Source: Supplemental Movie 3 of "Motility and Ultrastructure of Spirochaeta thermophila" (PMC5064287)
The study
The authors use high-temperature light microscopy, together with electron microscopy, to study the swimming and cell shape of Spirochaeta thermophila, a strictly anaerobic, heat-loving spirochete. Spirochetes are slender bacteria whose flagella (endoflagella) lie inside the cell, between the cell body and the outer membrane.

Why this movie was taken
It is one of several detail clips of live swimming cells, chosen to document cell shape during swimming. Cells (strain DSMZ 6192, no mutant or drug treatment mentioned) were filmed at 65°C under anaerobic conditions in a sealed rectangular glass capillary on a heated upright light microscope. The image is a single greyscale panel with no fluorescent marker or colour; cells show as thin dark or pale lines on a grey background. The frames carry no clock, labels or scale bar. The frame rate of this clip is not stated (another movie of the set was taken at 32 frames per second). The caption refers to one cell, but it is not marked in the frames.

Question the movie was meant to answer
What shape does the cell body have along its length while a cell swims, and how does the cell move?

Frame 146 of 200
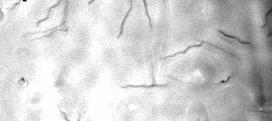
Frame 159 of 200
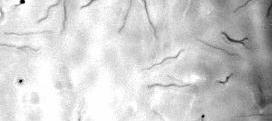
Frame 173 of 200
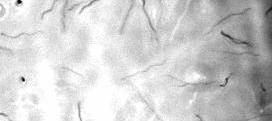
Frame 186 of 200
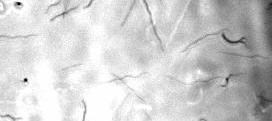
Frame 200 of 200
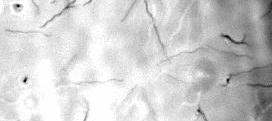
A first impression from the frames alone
Thick trunk splits reversibly into two strands at one end: two braided cells, or one cell folded back and wound on itself. Seen: from about frame 146 this body is darker and thicker than in-focus neighbours. One end forks at frames 159-160, closes by about 165, runs as two close strands along the distal half near 173, and reopens at 182-200. The opposite end stays single and blunt. The trunk bends as one unit (bow, U, S) without net travel, and no second cell is seen leaving. Inference: a chance crossing should slide apart, so a hairpin with two free ends, a braided pair, or an incompletely separated daughter pair fits better. In a hairpin, both motor-bearing ends would lie side by side, which could cancel thrust. A thin second cell lying along the first is not excluded.

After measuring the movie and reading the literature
One bacterium folded double, later opening into a loop
In one recording of live corkscrew-shaped bacteria at 65°C, one dark, forked body that looked like two cells later opened into a thin continuous loop, so it was probably one long cell folded double for about six seconds; why it folded was not tested.

Limits first: this is 1 body in 1 recording. There is no independent repeat, no matched-focus control and no test of cause, and the folding step is hidden behind crossing cells.

The first reader saw a dark body that forks and closes at one end and could not tell two braided cells from one folded cell. The fork is real. It is open at frames 158-163, closes by about 165-169, shows two strands with a gap at 170-174, and reopens at 179-200. The 'thickness' is extra darkness, because width matches a single cell (about 2.5 px). The trunk has 1.7-2.3 times the contrast of the upper limb in 3 of 3 measurable frames. The lower limb, however, is much too faint for simple doubling, and at frames 130-144 the manual trunk traces have the contrast of one cell. Doubling is thus supported from about frame 160, with focus contributing.

The clip alone cannot say who owns the two strands. The overview movie is its uncropped parent, with 202 more frames. There the body tightens into a dark knot (about 230-247), shows a small loop at the formerly blunt end and a fork at the other, then a clear end loop (298-314), and opens into a thin loop that runs on into two limbs (317-332). Traced contours are 56-67 px, against a free-cell median of 47 and a 95th percentile of 63: right for one longish cell, too short for two average ones. These paths used hand-picked points, and limb tips overlap other cells. Two short cells of about 30 px, or an undivided daughter pair, are not excluded. One folded filament is best supported (0.80).

A second forked body in the same recording keeps an inverted V throughout the sampled 12 s, with an apex eyelet at 356-376. It never unfolds, so it is compatible but not proof: unfolding was seen in 1 of 2.

The authors report 180° bends, ends in close contact and knot-like forms. They do not describe a folded cell that lasts for seconds, forks and reopens. Plectonemes that form and resolve are known in multicellular gliding cyanobacteria, so the shape is of a known kind. Whether the strands truly wind (0.55), and whether the polar motors drive it (0.25), is untested; what was measured is only that the body did not travel over frames 144-200.

Decisive test: membrane-stained, fast focal stacks of such bodies in new recordings, with and without stopping the motors.

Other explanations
1. Two entwined cells: explains the double contrast and the fork, and two short cells fit the f180 lengths. Against: the blunt end opens to a loop with a continuous-looking contour, total length near one cell, nobody seen leaving. 0.14.
2. Daughter pair still joined at one pole and folded at the junction: gives the same picture; no septum could be resolved. A variant of the folded filament, about 0.15 within the 0.80.
3. Chance crossing or defocused passer-by: against, the fork keeps returning on the same body over more than 60 frames while the oblique neighbour and the cell above stay separate. 0.02.
4. Focus or display artefact: focus can explain part of the rising darkness but not two strands with an open gap or a loop. 0.01.
5. Branched or damaged cell, or debris: against, it opens into a thin loop. 0.03.

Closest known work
Nearest: PMC5064287 (source, opened): same cells and recording; reports 180° bends, ends in contact and knot-like forms. Left as new: in 1 body, a doubled-back form lasting seconds that forks reversibly and later opens into a loop.
PMC12286601 (opened by word search): multicellular gliding cyanobacterial filaments buckle, twist into plectonemes and later resolve; almost all of 61 buckling or plectoneme cases were in filaments over 400 µm. Same kind of shape; differs in organism, scale, multicellularity and drive.
PMC7225975 (spirochete motility review, opened by word search): says the body is 'elastic but not too flexible to be buckled by mechanical stress'; the source's 180° bends already sit uneasily with that. No hairpin or entwined cell in the passages returned.
Other hits were not opened; by title or opening none describes it. Bacillus macrofibres are recalled from memory only; the search did not find them.

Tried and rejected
Trunk width as a test of doubling: FWHM about 2.5 px for trunk and single cells, no difference. Limb contrast at f180: -34 and 47, unusable because the neighbouring strand enters the background. Lower limb at f160/f192: 45 and 52, not half of the trunk. Loop at f308/f320: 64 and 59, below a normal single cell, perhaps for the same background reason. Trunk at f130/f144: 144/143, single level, against early folding. Total darkness: medians drift from about 3,200 to 6,000, then fall, so not conserved. Back-tracing: an upright body with a fork or eyelet at 38-48 and a U at 117-120 may be the same cell, but crossings prevent a link. Third candidate at about (54, 316): a dark particle with a tail, rejected.

